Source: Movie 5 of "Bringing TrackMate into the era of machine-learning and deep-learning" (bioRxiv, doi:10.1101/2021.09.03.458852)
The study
The authors present a new version of TrackMate, a Fiji plugin for tracking objects in microscopy images. It can now use machine-learning and deep-learning segmentation tools and store each object's outline, so that shape can be measured as well as position. They try it on many kinds of images.

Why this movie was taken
It is the bacterial example. Neisseria meningitidis expressing PilQ-mCherry was filmed live on a spinning-disk confocal microscope; PilQ is a protein of the outer membrane. An ilastik pixel classifier trained to segment individual bacteria was loaded into TrackMate. There are three panels of the same field: left, the PilQ-mCherry fluorescence in grey; middle and right, the same images with coloured TrackMate overlays. The caption does not explain the overlays or colours; they probably show detected outlines and tracks, coloured by track identity. The printed clock runs from 0 to 335 min (about 5 min per distinct frame, inferred; many frames are repeats). Scale bar 25 µm.

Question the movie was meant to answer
Can individual bacteria be segmented and followed over time, and what do their number, shape and arrangement do during the recording?

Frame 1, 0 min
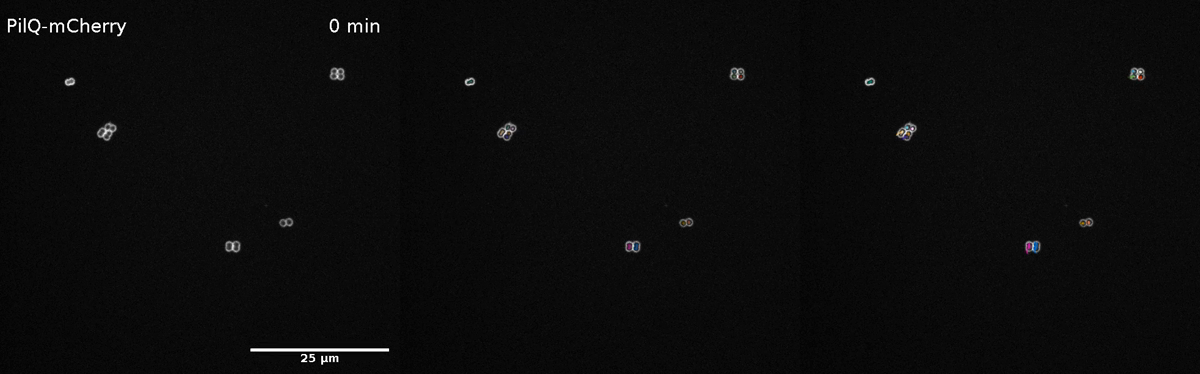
Neisseria meningitidis is a Gram-negative coccus that usually lives as pairs, because daughter cells stay attached after septation. PilQ is the outer-membrane secretin, a ring-shaped pore through which type IV pili extend and retract. In other work those pili drive twitching motility, DNA uptake and the gathering of meningococci into aggregates. Here PilQ-mCherry mainly serves to mark the envelope: each bacterium appears as a bright rim around a dark cytoplasm, so PilQ is spread around the cell at this resolution. The pili themselves are not labelled, so their activity cannot be read directly.

The recording will test whether individual cells can be followed as they grow, divide and stay together or separate, over about five and a half hours, long enough for several generations if growth is good.

At the start the population is sparse, with five separate units caught at different stages of the division cycle: two pairs near each other, a compact tetrad (the uppermost unit), a compact group of about five cells, and one isolated, two-lobed cell with no finished septum. In the lower of the two close-up pairs, both partners are elongated along their shared interface, whereas the smaller pair is made of two round cells. This fits the alternating, right-angled division planes described in the related gonococcus (PMC12203958): the elongated partners are probably close to dividing and the round ones have probably just divided. One frame cannot show whether any of them is growing.

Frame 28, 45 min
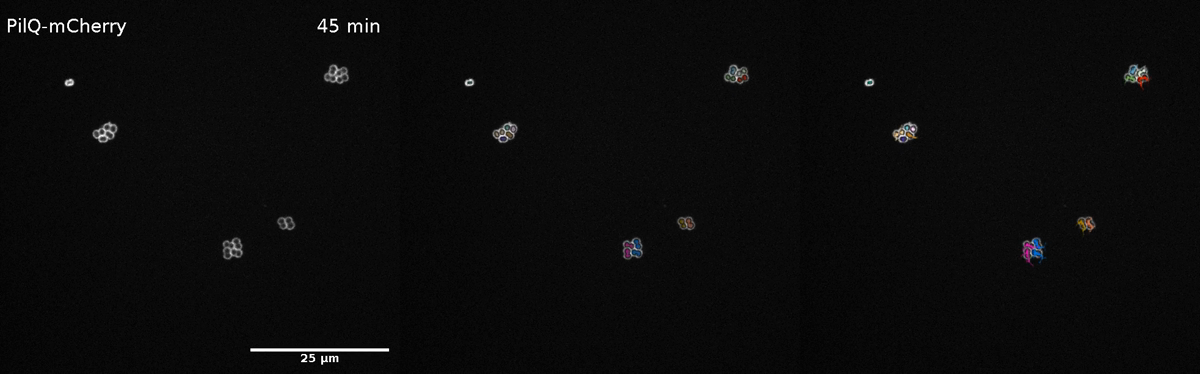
Four of the five units are growing and dividing, and their daughters stay attached. In the lower close-up pair, both cells pinch across their long axis by about 10 min and form a tetrad by 15 min. This septum lies across the old one, supporting the alternating planes suggested earlier, and both partners divide together, as expected of sisters born at the same septation. All four cells are pinching again at 45 min, giving eight lobes, so a generation takes about 35 min. In this second round not all four elongate across their newest septum, so strict alternation is not evident for each cell.

The smaller pair lags by about one generation: its round cells elongate until about 35 min and constrict at 40 to 45 min, in step with the larger group's second division. The uppermost tetrad has seven or eight cells in a skewed cluster. The compact group has gained only one cell, about six in all, but these have enlarged and begun to elongate.

PilQ outlines the daughters, so envelope growth probably continues to incorporate it. Cells shift mainly as growth pushes neighbours apart; no colony travels or merges, giving no sign of the twitching that carries free meningococci at about 1.6 µm/s (PMC4449605). The isolated unit has not grown: between about 30 and 40 min it shrinks, loses its waist and its lumen narrows, so it may be losing turgor and dying.

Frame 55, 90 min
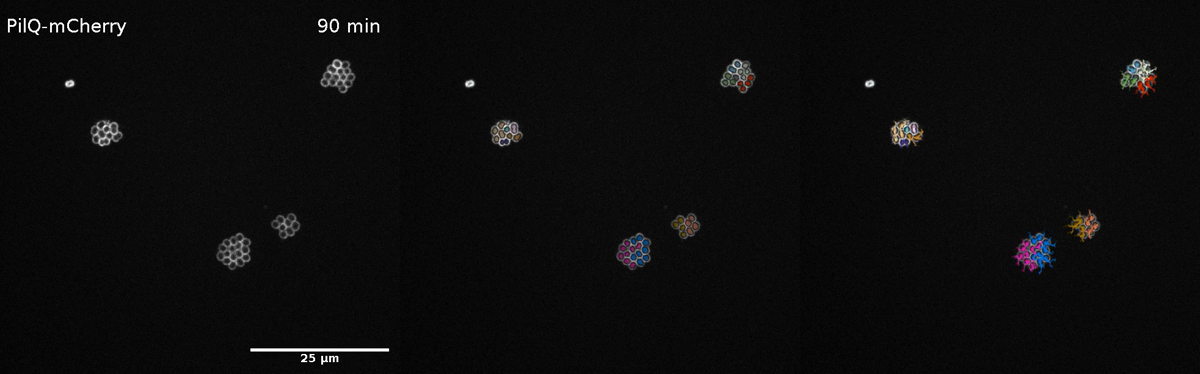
The growing groups turn from countable pairs and tetrads into compact microcolonies, and the two close neighbours divide in nearly synchronous waves. The lower colony completes its division to eight cells by about 50 min, and nearly all eight divide again at 75 to 80 min, giving sixteen that remain at 90 min. The smaller pair becomes a tetrad by 50 min and eight cells by about 85 min. Both therefore need about 35 min per generation: the smaller colony is one generation behind but grows no more slowly. Cells this few generations from a common ancestor probably stay in step because their cycle times vary little.

The uppermost colony goes from about eight cells to about fifteen. The compact group is slower, with some ten cells from six and an area gain of roughly 60%, whereas the others about double.

The daughters' neat square arrangement gives way to staggered, nearly hexagonal packing; attached spheres pushed by growth probably settle into the tightest arrangement. The track colours seem to follow founder lineages: the lower colony's two families remain in adjoining sectors, so cells scarcely mix. Adhesion, possibly including pili, could hold them there. The uppermost group's four lineages match its start as a tetrad.

The isolated unit remains small and undivided, strengthening the case for dormancy or death.

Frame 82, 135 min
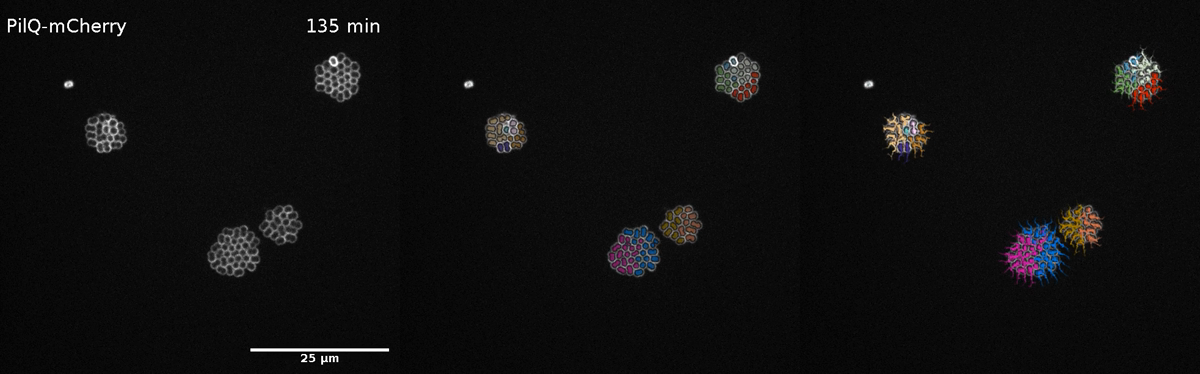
All four growing groups keep proliferating, and the lower colony divides in another nearly synchronous wave: sixteen cells become about thirty-two between about 105 and 115 min, and many are elongating or pinching again at 135 min. Its late-starting neighbour goes from eight to about sixteen in the same wave, so the two stay in step at about 35 min per generation. Their expanding margins nearly meet by 135 min, while their centres scarcely move, so growth rather than twitching is closing the gap.

Peripheral cells leave outward-pointing tracks, whereas central cells shift little, as expected when each division pushes its neighbours toward the free edge. The two families still meet along a nearly intact border. Cells remain individually outlined in a flat sheet, probably because they are physically confined.

Growth is uneven elsewhere. In the compact group, one round interior cell and a neighbouring pair stay undivided while cells around them multiply, holding that colony's expansion slightly below the others. In the uppermost colony, one cell near the margin has a conspicuously strong PilQ rim from about 90 min, which brightens steadily while all its neighbours divide; it may be stressed or arrested, accumulating PilQ without sharing it between daughters, though a tilt out of the sheet could also brighten it. The isolated unit remains inactive.

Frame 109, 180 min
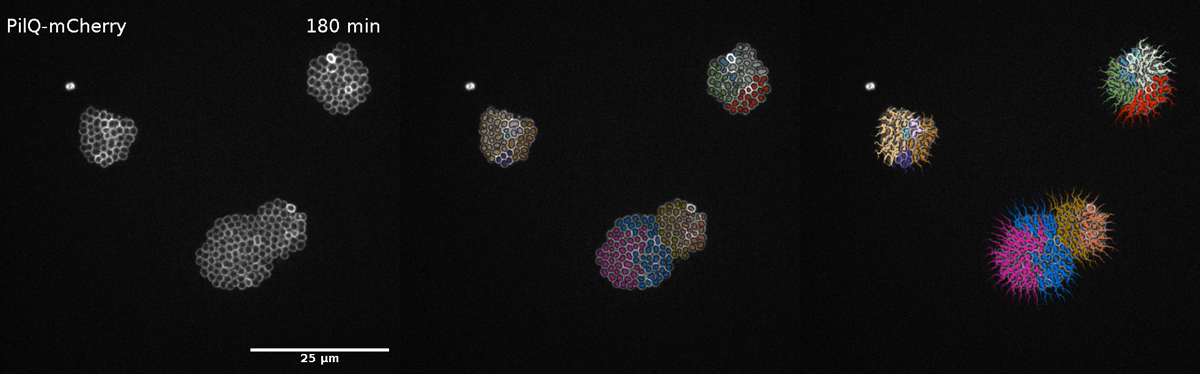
The two neighbouring colonies join into one continuous sheet because growth closes the gap between them. Their margins first touch at about 140 min, and daughter cells then fill the cleft, while the two colonies' centres stay about 9 to 10 µm apart. The lineages still abut without visible mixing. The waist fills steadily and is only a shallow notch on each side by 180 min, although the mass is still clearly elongated. In other work, gonococcal colonies pulled together by pili are described as coalescing like liquid droplets, with the first contact closing within seconds in simulations (PMC8132470). This pair behaves more like packed, adherent cells under confinement, whose cleft is filled by division over tens of minutes, although that does not show that pili are absent.

All four colonies nearly double in area over 45 min. That is a little less than an unchanged 35 min generation would give, so growth may be starting to slow or cells may be packing more tightly; there is no abrupt limitation. The compact group now keeps pace, but expands unevenly and becomes angular.

A second strongly PilQ-rimmed cell appears at the margin of the late-starting colony, brightening from about 145 min, and a few more follow in its interior by 180 min. The marginal one stays single while its neighbours multiply, like the bright cell in the uppermost colony, which makes sporadic arrest or damage more plausible. The isolated unit remains inactive.

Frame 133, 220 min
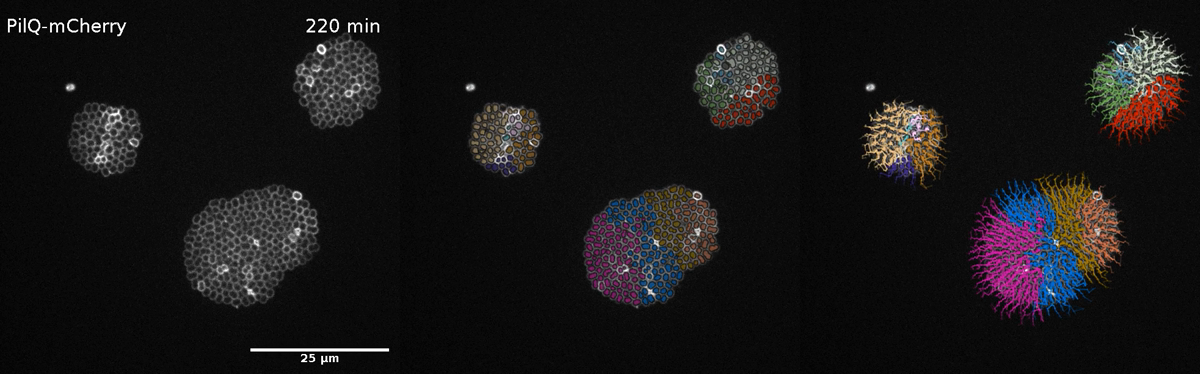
Most cells keep growing and dividing, but a minority now appear to be failing. In the joined colony, several interior cells have strong PilQ rims from about 180 to 190 min, then shrink into compact, star-shaped remnants between about 200 and 220 min. They probably lose turgor or lyse, and growing neighbours press into the space, folding PilQ-bearing envelope into a smaller area. This strengthens the damage reading of strong rims, though squeezing out of the sheet remains possible. The two earlier bright cells near colony margins remain open rings, so a bright rim does not always lead quickly to collapse.

These losses barely slow the colonies: the joined mass gains roughly three quarters in area in 40 min, the uppermost colony also expands strongly, and cells spread apart at similar rates from the centre to the edge. The compact group expands less, by about 55%, and its bright cells cluster along its slow interior lineages, still as open rings.

Growth fills most of the remaining notch, and both the joined mass and the compact group become rounder. Lineage sectors stay coherent, so rounding needs no large-scale mixing.

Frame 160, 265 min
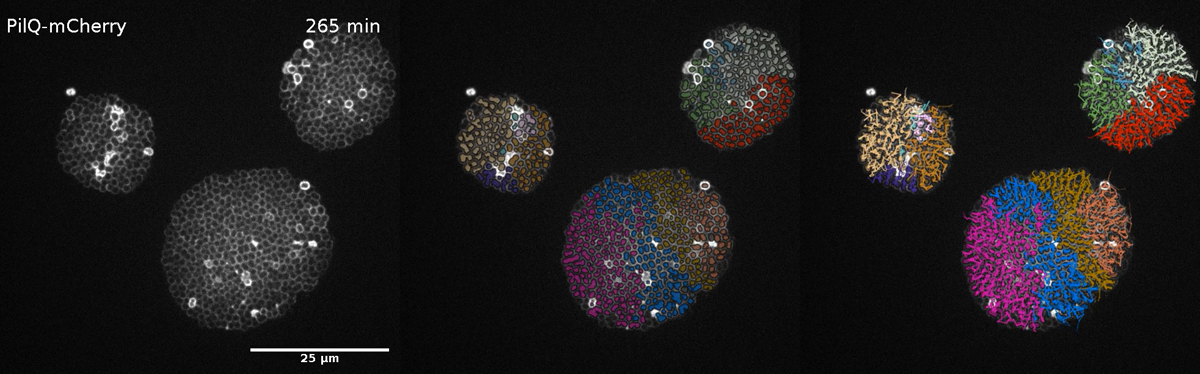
The colonies change regime: in all three, the interior nearly stops spreading. Until about 245 min interior cells still move apart fast enough to double the sheet's area in about 50 min. The joined mass slows several-fold at about 250 min, and the other two by 260 to 265 min, while interior cells keep their outlines and neighbours with little visible division. The colonies differ twofold in radius, so a shared cause such as exhausted nutrients or oxygen, or accumulated light damage, explains the timing better than crowding that depends on colony size. Over the whole interval the joined mass still gains roughly 70% in area, the others a similar proportion, because growth was fast at first and the margins keep advancing. The mass becomes nearly circular, with a shallow notch left.

Tracks become short for two reasons: interior cells are coming to rest, and outlines of dim cells begin to drop out at the advancing margin.

PilQ rims fade only toward the margin; central cells keep their brightness and sharp outlines. General bleaching or central haze is therefore unlikely, but thinner or slightly defocused edges could contribute, so less PilQ per cell is not established.

More strong-rimmed or collapsed cells appear, particularly in the compact group's interior and the joined mass's slow-starting half. Bright, undivided cells near the edges are carried outward, remaining open rings. Founder sectors persist despite ragged borders. The compact colony nearly reaches the inactive isolated unit.

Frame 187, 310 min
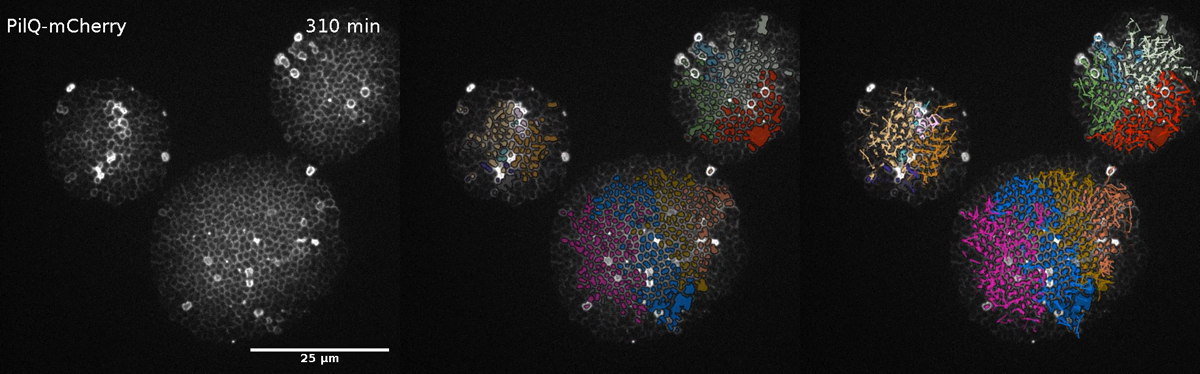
Colony expansion now comes almost entirely from the margins. Bright remnants and their neighbours inside the joined mass barely change position or spacing, while its edge moves outward by roughly 2 µm. The two smaller colonies advance about the same distance, so the joined mass gains only about a quarter to a third in area and the compact colony about half. The same interior cells stay outlined in the same shapes, with no new wave of constrictions, and their rims stay as sharp as before. Growth arrest, from scarce nutrients or oxygen or from damage, therefore looks more likely than daughters leaving the plane, though one optical section cannot exclude stacking.

The advancing rim consists of progressively fainter cells that TrackMate mostly misses, and some neighbours are merged into single objects. Because central brightness holds steady, simple bleaching does not explain the dimming. Cells still dividing at the edge may be diluting PilQ-mCherry, or failing to mature mCherry, which needs oxygen (PMC10386293); a thinner or defocused edge remains possible.

The compact colony's rim reaches the inactive isolated unit at about 280 to 285 min, then turns it and begins to carry it outward. Undivided bright cells at the edges still ride outward, and one at the compact colony's margin loses its dark lumen by about 290 min, as if failing or tilting. The joined mass closes on the uppermost colony. Founder sectors remain coherent.

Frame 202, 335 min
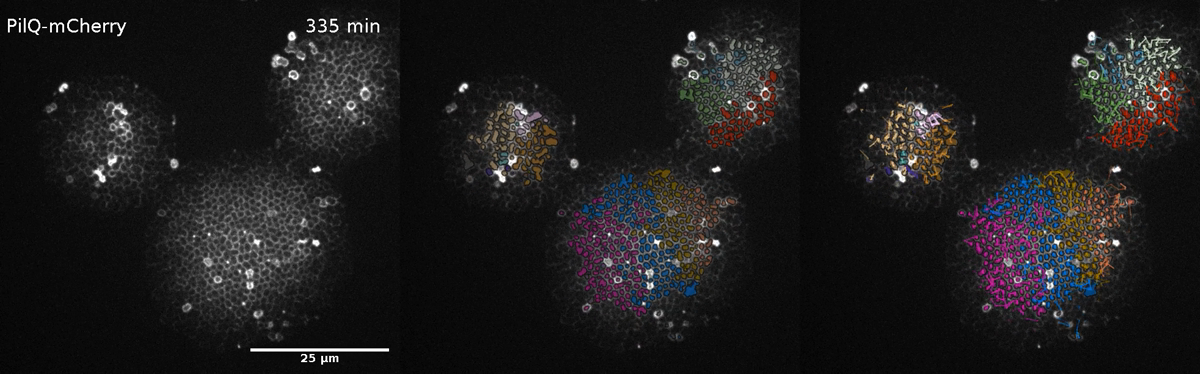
Slow growth continues only at the margins: the compact and uppermost colonies' faint rims advance by roughly 1 µm and the joined mass's by less, with no acceleration. The compact colony's rim carries marginal bodies, including the inactive isolated unit, outward by about 1 to 2 µm, so it is still pushing. The joined mass and uppermost colony now nearly touch through faint peripheral cells. Inside the joined mass, cells and collapsed remnants keep almost the same arrangement, and the short tracks fit almost no displacement. Since the same outlines persist without constricting further, arrested division is the simplest reading; daughters leaving the imaged plane cannot be excluded.

Cell failure continues too. The strongly PilQ-rimmed cell between these two colonies stays an open ring until about 325 min, then narrows and becomes compact by 335 min. Collapse can therefore occur at the free edge, so interior pressure is not required, though tilting could mimic it. The strong-rimmed bodies already present along the joined mass's lower margin persist.

The recording ends with coherent lineage sectors and no visible twitching-driven mixing. Interior bacteria remain individually resolvable, but the dim growing rim is largely missed, so tracked numbers underestimate proliferation.

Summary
Meningococci grow as attached cocci, and PilQ-mCherry in the outer membrane outlines each one. At 0 min there are five founder units. Four proliferate, while one small two-lobed unit never divides and shrinks at 30–40 min. The lower pair's first division crosses the previous septum; it becomes a tetrad by 15 min, then eight cells at about 45 min, sixteen at 80 min and thirty-two at 115 min, nearly synchronous waves with a generation time near 35 min. Daughters stay together and settle into staggered, nearly hexagonal sheets, with growth pushing cells outward. Two neighbouring colonies touch at about 140 min, form one sheet by 180 min and are nearly circular by 265 min. Founder lineages remain in coherent sectors throughout, as expected of adherent, crowded cells without visible twitching. From about 90 min a few cells acquire strong PilQ rims; from about 200 min some collapse into compact remnants, probably through damage or lysis. At about 245–265 min the interiors of all three colonies, despite different sizes, nearly stop spreading while increasingly dim peripheral cells keep advancing. Interior cells then keep the same outlines to the end, so arrested growth is more likely than growth hidden out of plane.

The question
The movie answers it partly. Bacteria are individually outlined and followed well while colonies are flat sheets: the 0, 90 and 180 min frames show cell number rising, round cells alternating with elongated dividing ones, and pairs becoming packed microcolonies with traceable lineages. Tracking weakens by 265 min, when outlines drop out at the margin. At 335 min most of the dim growing rim is missed and some neighbours are merged, so tracked numbers underestimate the population. Collapsed cells also distort shape measurements. The overlays alone cannot establish segmentation accuracy or correct links between mother and daughters; that needs manually annotated cells. A single plane also cannot count stacked cells.

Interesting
First, strong-rimmed cells stop dividing and some collapse, and in the compact colony they cluster on slow interior lineages. This could mean inherited damage, local stress or phototoxicity. I am fairly confident of arrest, less so of death, since tilting can mimic collapse. A membrane-permeability dye, z-stacks and reduced illumination would separate these.

Second, lineages scarcely mix, and the joined colonies round up without large-scale rearrangement. The lack of mixing is clear; its cause is not. Confinement, weak pilus retraction or an impaired PilQ fusion are all possible. Compare the untagged parent with *pilE* and *pilT* mutants under the same confinement, label pili, and test transformation and twitching in the tagged strain.

Third, the interiors of three differently sized colonies slow within about 20 min of each other near 250 min, and late expansion is confined to a dimming margin. The shared timing favours a common cause, such as nutrient or oxygen depletion or light dose, over pressure set by colony size; stacking is less likely because central cells stay sharp, but is not excluded. Steady central brightness argues against bleaching as the reason for the dim rim; dilution of PilQ-mCherry, poor mCherry maturation without oxygen (PMC10386293) or a thin or defocused edge remain open. Z-stacks, pulse labelling of new peptidoglycan, perfusion with fresh aerated medium and a lower light dose would separate these.

